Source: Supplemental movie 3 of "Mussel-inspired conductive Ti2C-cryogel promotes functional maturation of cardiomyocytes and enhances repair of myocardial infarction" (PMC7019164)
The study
The authors make engineered cardiac patches (ECPs) by seeding neonatal Sprague-Dawley rat cardiomyocytes into a porous cryogel (methacrylated gelatin, PEGDA and a dopamine cross-linker) containing different amounts of Ti2C, a conductive two-dimensional titanium carbide. They test the patches in culture and in a rat model of myocardial infarction.

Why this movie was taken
It records the contraction behaviour of different patches in culture. The paper's series is Ti2C-free cryogel and cryogels with 2, 4 or 8 mg/ml Ti2C (Ti2C-2-, Ti2C-4- and Ti2C-8-cryogel). The view is through a microscope with a video camera; no fluorescent marker is mentioned. The last frame is a single view labelled Ti2C-8-cryogel; the first is almost black and unlabelled. The patches are probably shown one after another, but the order and number of clips are unsure. The supplement says day 7 of culture; the main text cites this movie for day 3. Videos were digitized at 25 frames per second for analysis; whether the file plays in real time is not stated. No clock or scale bar is visible in these two frames.

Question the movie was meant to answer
Do the patches move on their own, and do the size and regularity of any movement differ with the Ti2C content?

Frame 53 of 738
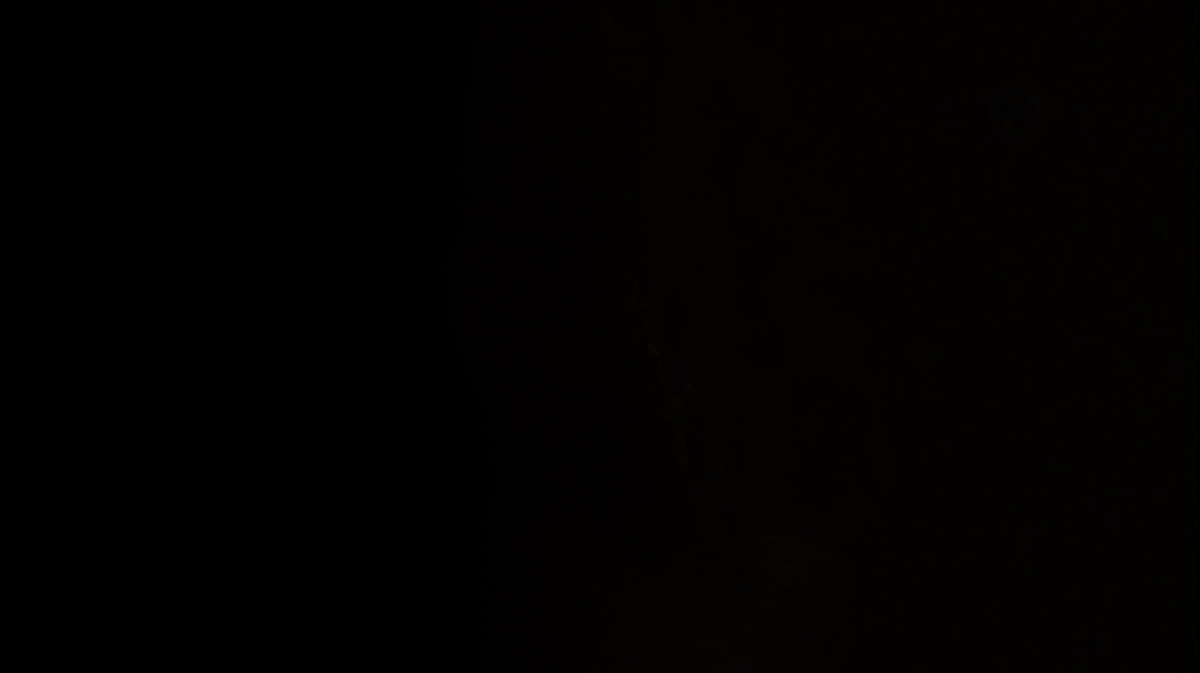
The system is a small piece of engineered heart muscle: neonatal rat cardiomyocytes attached to the pore walls of a soft gelatin-based cryogel. In general, some neonatal cardiomyocytes depolarize spontaneously; calcium enters, triggers further release from the sarcoplasmic reticulum and drives actomyosin shortening. Gap junctions pass the depolarization on, so if enough cells are coupled they shorten together and tug the elastic scaffold, which recoils as calcium is cleared. Isolated groups would instead twitch locally and out of step. The experiment asks whether Ti2C changes that outcome, perhaps by linking cells electrically across pore walls, though it could also act through stiffness, adhesion or cell maturation. Patch movement reports the mechanical result, not voltage or calcium directly.

Here the patch appears only after strong brightening, probably because the clip is fading in. Its thick body blocks transmitted light and ends in a ragged, granular margin, probably scaffold with attached cells or debris, beside mostly clear medium holding a rounded body, perhaps a detached cell. Individual cardiomyocytes and sarcomeres cannot be resolved, and no label gives the Ti2C dose. One frame cannot show whether the muscle is resting, contracted or silent; this margin is the reference against which repeated inward pulls and recoil would reveal beating.

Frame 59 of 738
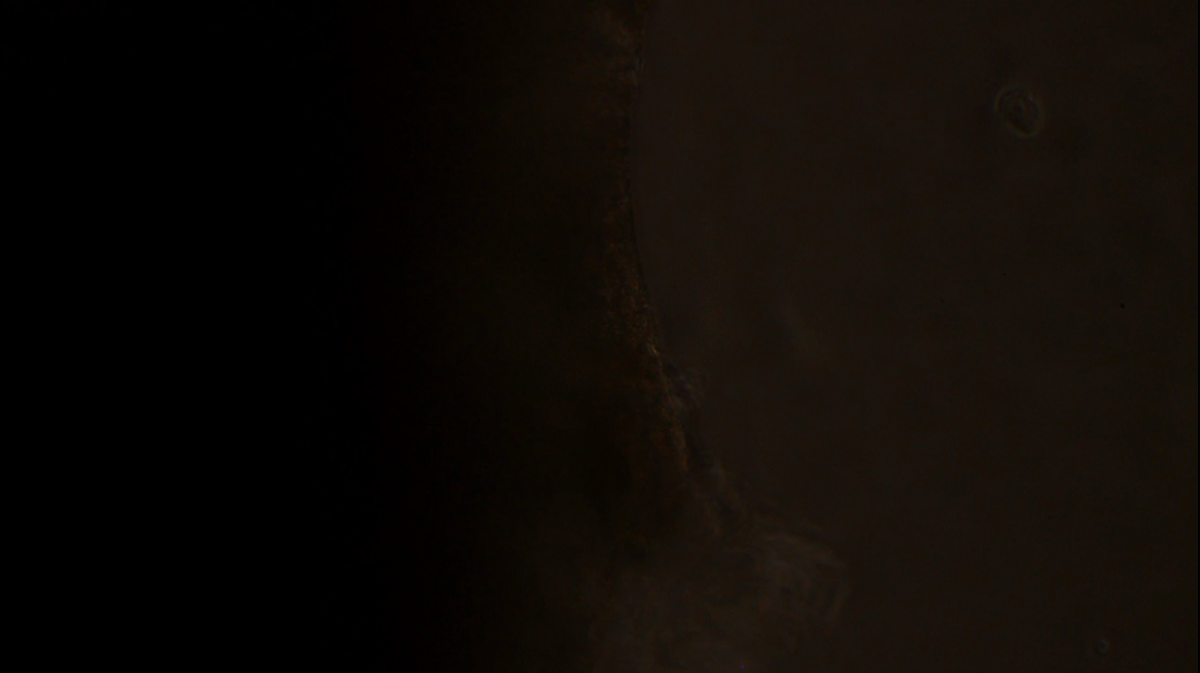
The patch shows no resolvable contraction or recoil between these two frames. Its margin, the loose folded fringe at its lower end and the rounded body in the medium keep the same positions relative to one another, so the brightening is the clip fading in rather than a response of the muscle.

This does not mean the cardiomyocytes are silent. If the file plays at 25 frames per second in real time, six frames span about a quarter of a second. Neonatal rat cardiomyocytes in other cultures commonly beat about one to three times per second, so the patch could be between beats, with calcium low and the elastic scaffold at its resting length. Two frames could also miss a brief twitch, or a pull too weak to shift this edge.

The opaque interior probably reflects scaffold thickness, with any Ti2C adding absorption, so darkness alone cannot reveal the dose.

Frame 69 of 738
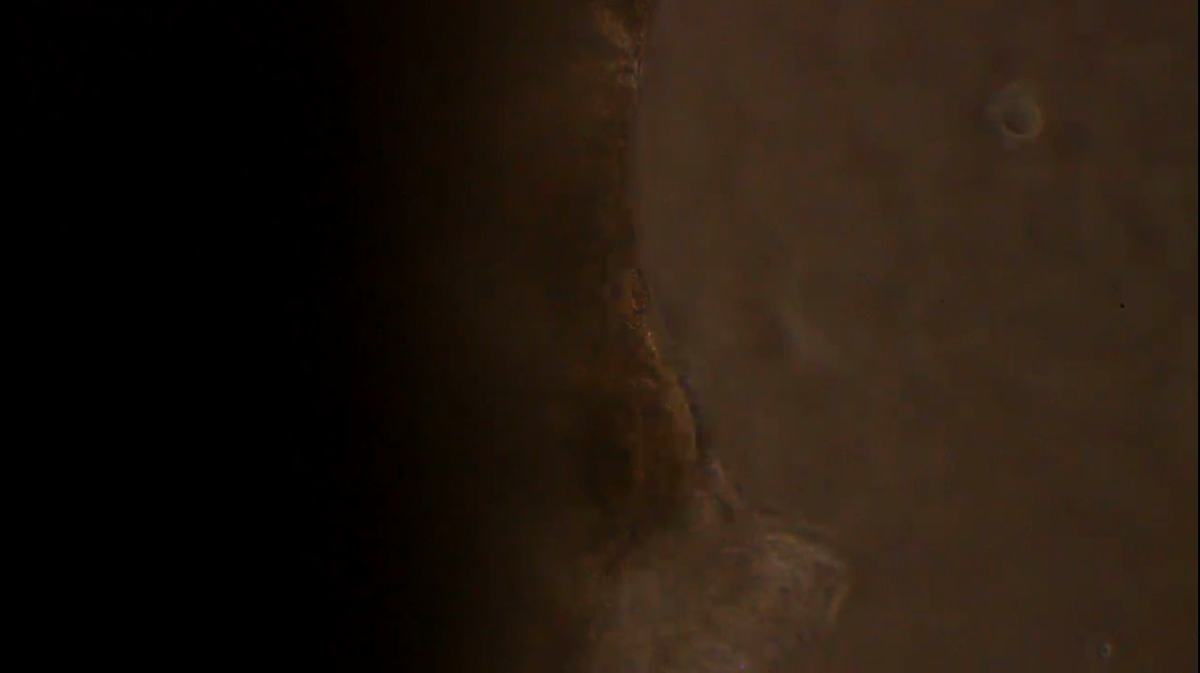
The control patch starts a local twitch: a short stretch of its margin abruptly draws together in the last few frames, after holding still while the clip brightens. The granular strip on the upper margin slides down and the small clump below it slides up, so the two converge, while the edge just above the folded fringe swells into a smoother bulge. The fringe is tugged only slightly, and a fixed speck does not move.

If playback is real time, this takes about 0.1 seconds, fast enough for calcium-triggered shortening and too fast for cell crawling or scaffold swelling. Neighbouring stretches moving in opposite directions is what a small group of cardiomyocytes shortening along the pore walls would do; a stage jolt would carry everything one way, and a focus shift would not bring neighbouring parts together. Fine texture is smeared while the edge moves, so the exact size of the pull is uncertain. The rounded body in the medium only blurs and drifts, so it says nothing about force. No recoil is visible yet; a return to the earlier shape would complete a beat.

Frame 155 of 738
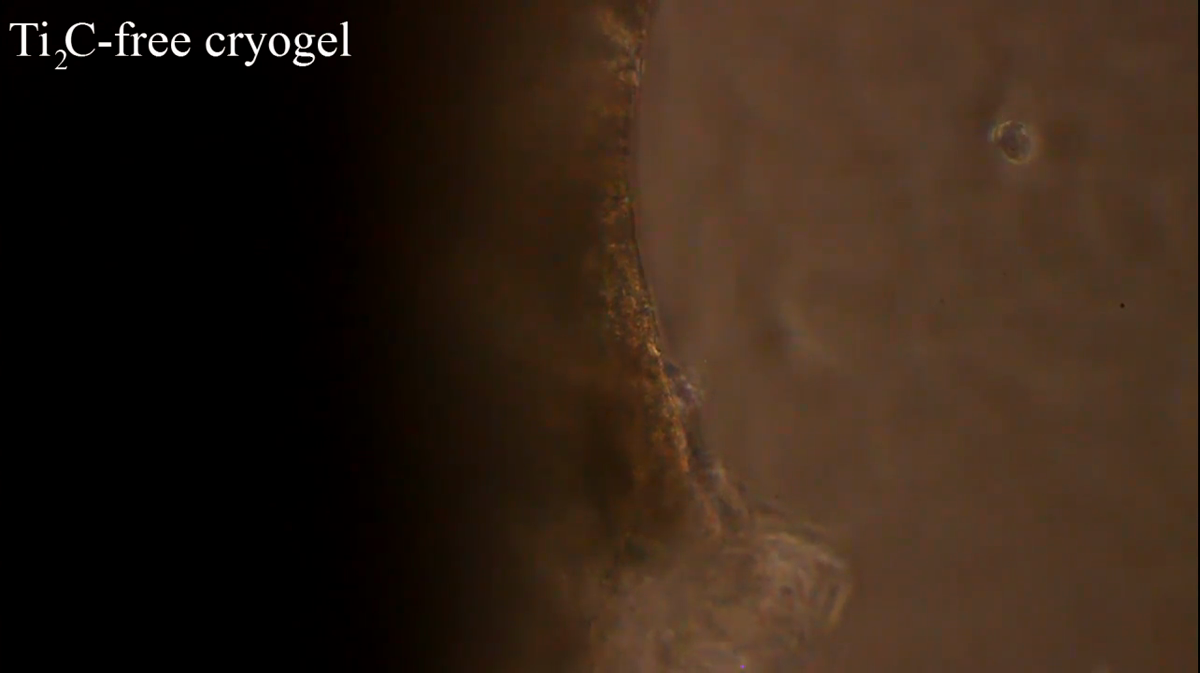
The label identifies this as the Ti2C-free control, where cardiomyocytes have only their own contacts to spread excitation through the gel. The twitch completes and does not repeat: the drawn-together margin is at its tightest near frames 69 to 71, is most of the way back by 75 and is restored by 77, about 0.3 seconds from peak to rest if playback is real time. This recoil fits calcium being cleared, crossbridges detaching and the elastic gel springing back to the same shape.

The margin and fringe then stay still through 155, with no second excursion. For about three seconds any movement is far smaller than the twitch, leaving only a very slow creep. Some cells in this patch can therefore fire and shorten, but they do so rarely here, and only a short stretch of edge follows, as expected if few cells are recruited together. The clip is too short to tell a slow rhythm from a single stray beat.

The rounded body drifts steadily one way along the patch through both the twitch and the stillness, suggesting slow flow or settling rather than a pull by the patch.

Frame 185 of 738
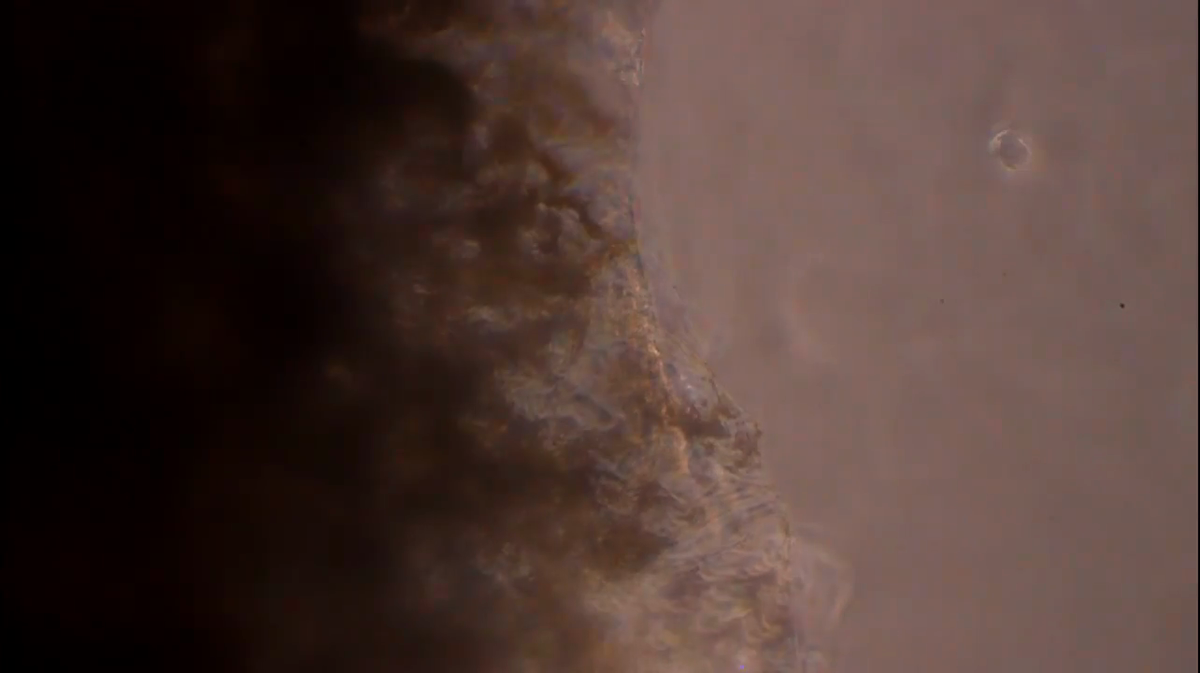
The control patch stays mechanically quiet to the end of its clip. Its granular margin and folded fringe hold their positions through frame 177 apart from a very slow creep, so the single twitch near the start is followed by about four seconds of stillness if playback is real time. A repeated beat of that size would have shown. Cardiomyocytes in this gel may still fire in groups too small or poorly coupled to move this edge, or the tissue may be in a pause: rat engineered heart tissue in another study beat in bursts separated by 30 to 40 seconds of inactivity (PMC4160570). The rounded body keeps drifting slowly while the margin stays still, as expected of flow or settling.

From about frame 180 a second patch dissolves in over the first, so the apparent spread of tissue is not contraction or growth. Its rough, folded edge probably shows pore walls with attached cells. It has no label yet, though the next dose, 2 mg/ml Ti2C, is likely. Its beating cannot yet be judged through the overlap.

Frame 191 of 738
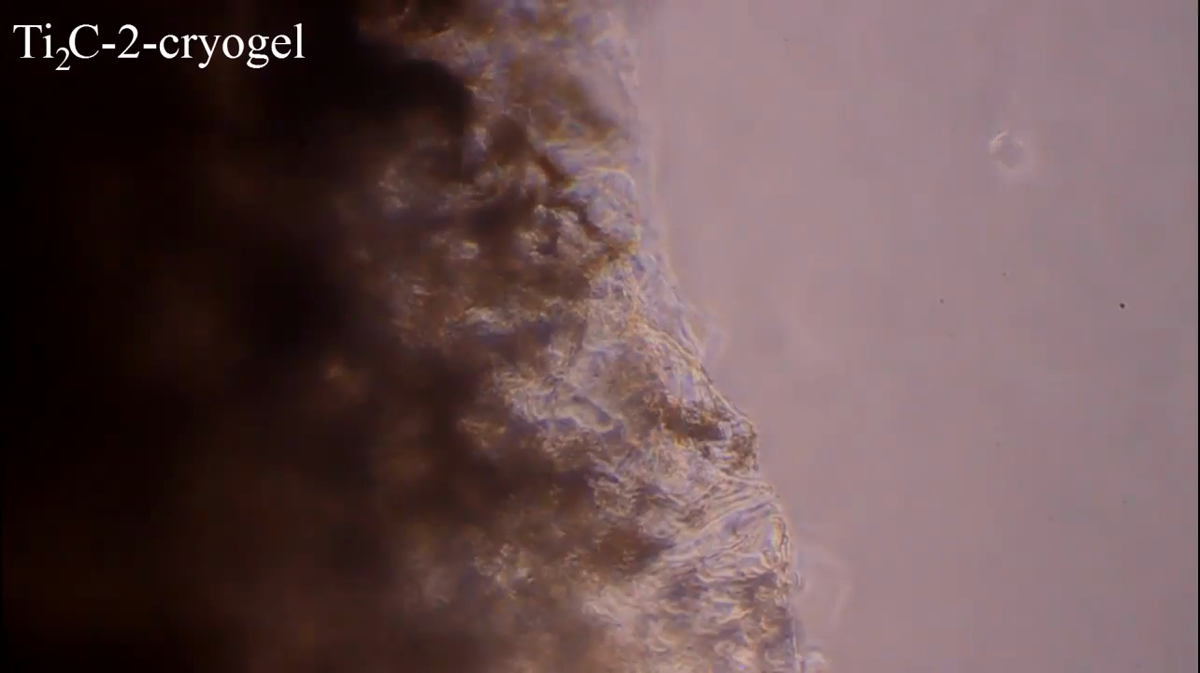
The Ti2C-2 patch, now identified by its label, is contracting as it replaces the control. The dark clump and thin folds on its margin slide inward and down along the edge together, reaching nearly their full excursion by frame 191, and the pore walls deeper in follow by a smaller amount. If playback is real time, the pull takes about a quarter of a second. It moves the edge by only about 0.7% of the width of the view, which is why it is easy to miss under the dissolve.

The whole visible rim shifts in one direction while the opaque interior shifts much less, so the gel is being deformed rather than carried by the stage. That fits cardiomyocytes shortening together along many pore walls after a shared wave of excitation, instead of one small group twitching. Gap junctions could do that coupling alone; whether the sparse Ti2C helps is a guess.

The control's edge, loose fringe and rounded body are only fading out, so they say nothing about this patch. Recoil of the folds is still to come.

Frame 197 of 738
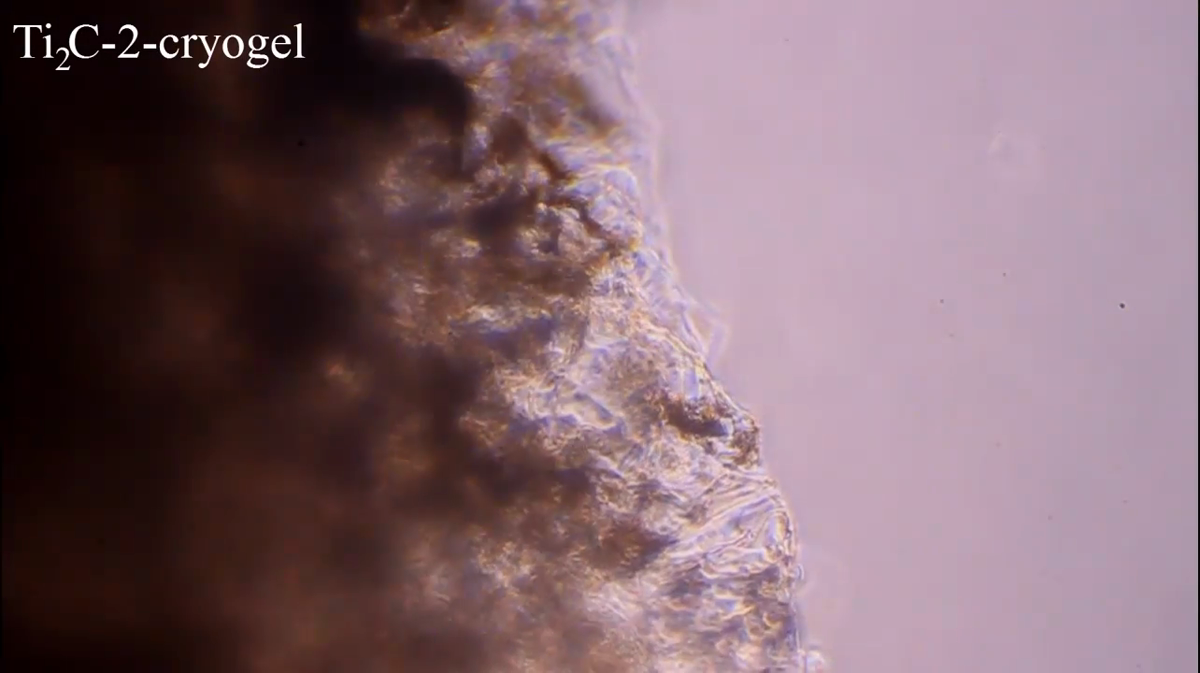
The Ti2C-2 patch turns from contraction to recoil. The clump and folds hold at their furthest inward position near frames 191 to 193, then move back outward, and by 197 the clump is about halfway home while the lower folds are nearly there. The slight outward step of the edge and the rearranged folds at the end of this interval are this relaxation, not an artefact of the clearing overlap.

If playback is real time, the first half of the recoil takes about 0.15 seconds. As calcium is pumped back and crossbridges let go, the stretched and bent pore walls would spring the rim outward. The upper margin and the pore walls deeper in return over the same frames, so a broad region releases together, as expected of coupled cells.

The specks over the medium stay put, and the brightening of the thick interior is only the control's image fading out. One pull and the start of its release make a beat very likely; a repeat is needed before calling it a rhythm.

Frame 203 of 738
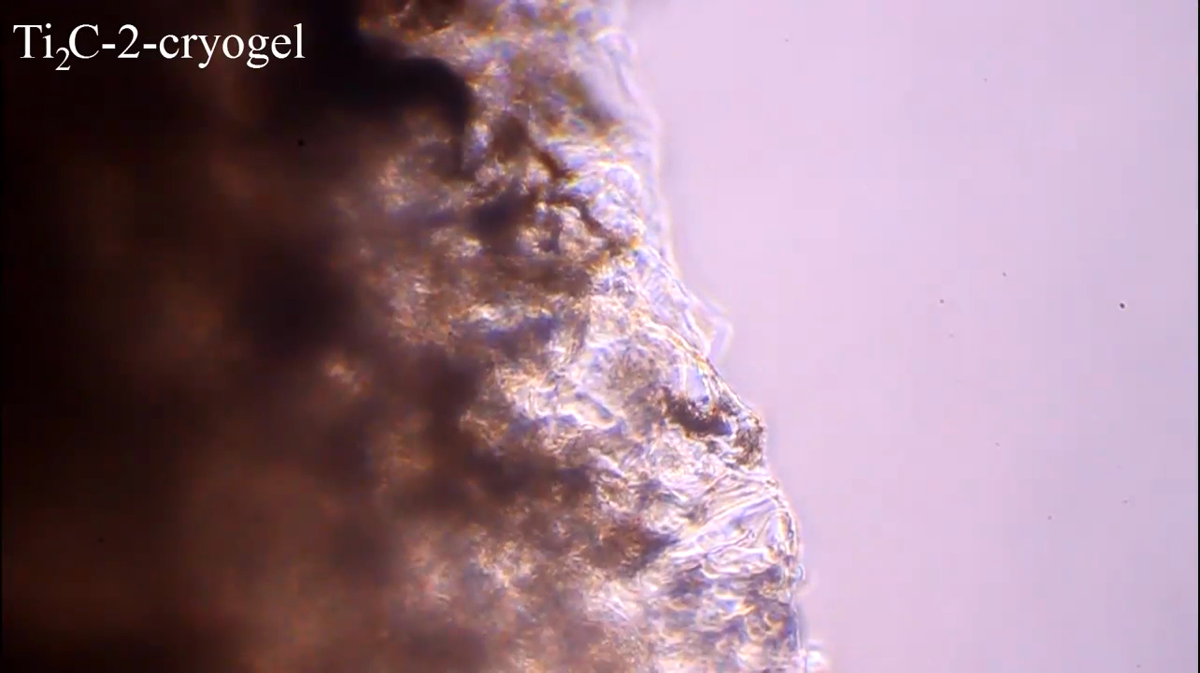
The Ti2C-2 patch finishes relaxing and comes to rest. The clump on its margin covers the last half of its way outward by about frame 201 and then holds, and the folds around it and the upper margin settle over the same frames. From first pull to full recovery this beat lasts about 18 frames, or 0.7 seconds if playback is real time, within the range expected of a neonatal twitch working against a soft gel.

The folds return to one definite shape, which fits an elastic scaffold pulled and let go by its cells and argues against a lasting contracture. The rim moves visibly and the opaque body hardly at all, probably because the edge is thin and free while the thick interior is held by more gel or carries less active force.

The brightening of the interior is the dissolve finishing, not tissue thinning. The thin, almost transparent flap on the outer edge is probably a sparsely seeded pore wall carried along by its neighbours. One complete beat has now been seen, so the patch is active; its rate and steadiness are still unknown.

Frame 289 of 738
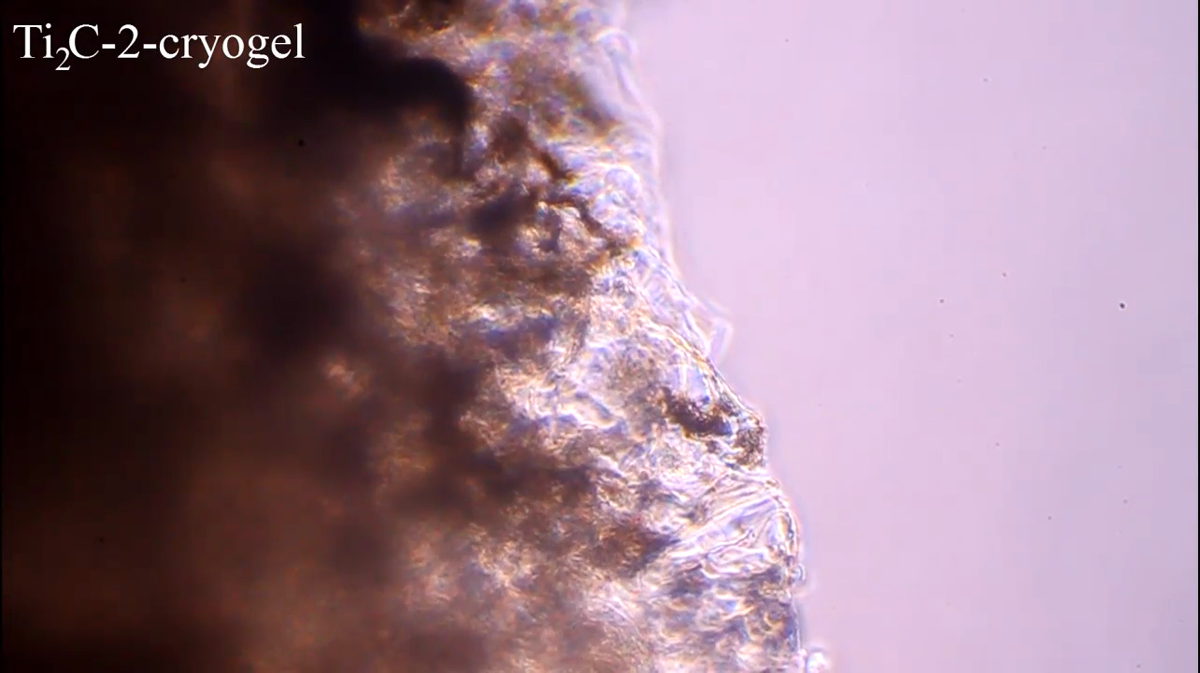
The Ti2C-2 patch beats repeatedly, then pauses. Its rim is pulled inward four more times, peaking near frames 213, 233, 251 and 269, each time to the same extent and each time returning to the same arrangement. If playback is real time the beats come about 0.75 seconds apart, with each twitch lasting roughly 0.7 seconds, so one beat begins almost as soon as the last has recoiled. That is about 1.3 beats per second.

The upper margin, the clump, the lower folds and the pore walls behind them move together, and displacement fades from about 0.7% of the view width at the edge to a small fraction of that in the opaque body. This graded squeeze is deformation of the gel and not stage motion. It suggests that one excitation recruits many cells along the rim, beat after beat.

After the last beat the patch is relaxed by about 281 and is still at rest at 289, when another peak was due. The pacemaking cells have probably skipped or delayed a beat; the frames show only that the muscle is quiet, not whether excitation failed to start or failed to spread.

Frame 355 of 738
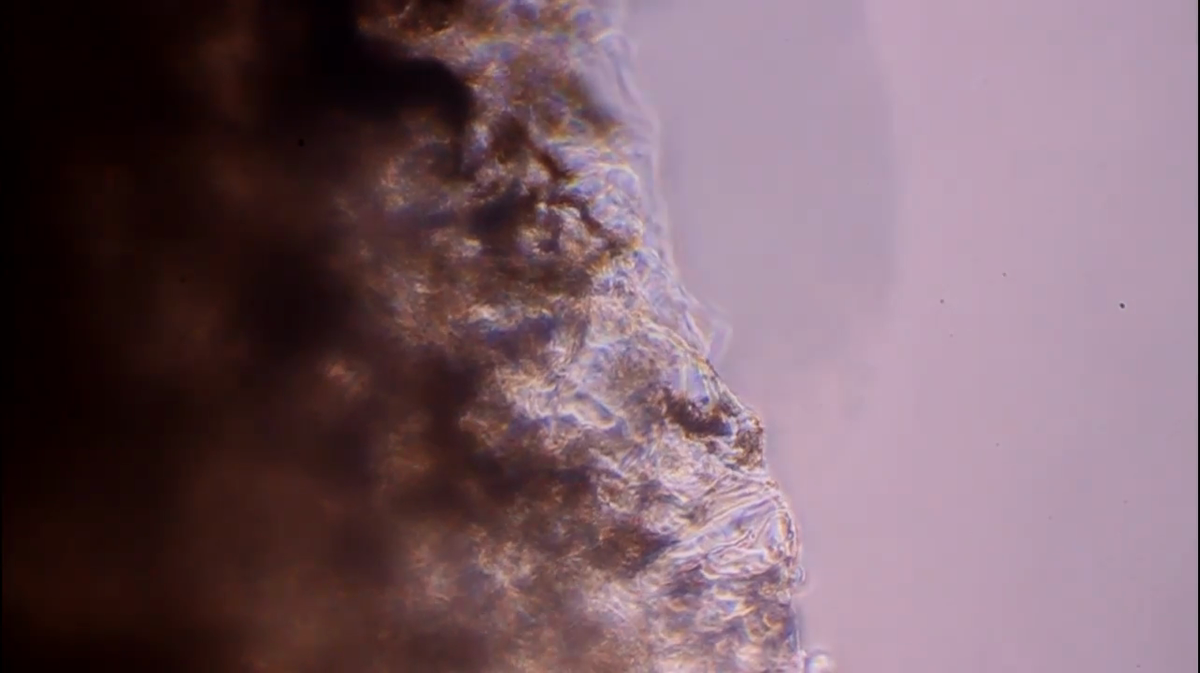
The Ti2C-2 patch ends its pause and resumes beating at about the same strength. The rim is pulled inward near frames 299, 320 and 343 and recoils after each. The gap before the first of these is 30 frames, about 1.2 seconds if playback is real time, against roughly 0.75 before; the next two come after about 0.8 and 0.9 seconds. The rhythm is therefore slightly slower after the pause and not perfectly regular, while the size of each pull hardly changes.

The pull is not confined to the clump: the upper margin, the flap and the lower folds move with it, and the specks in the medium do not. Equal strokes with uneven timing suggest that the same cells are recruited each time and that what varies is when the beat is started, probably in a pacemaking group outside this view. Automatic cultures of neonatal rat cells often vary in this way (PMC4452796). The opaque interior moves far less than the rim.

The patch is back at rest by frame 355, when a third patch begins to dissolve in; the shadow beside the margin is not growth or contraction.

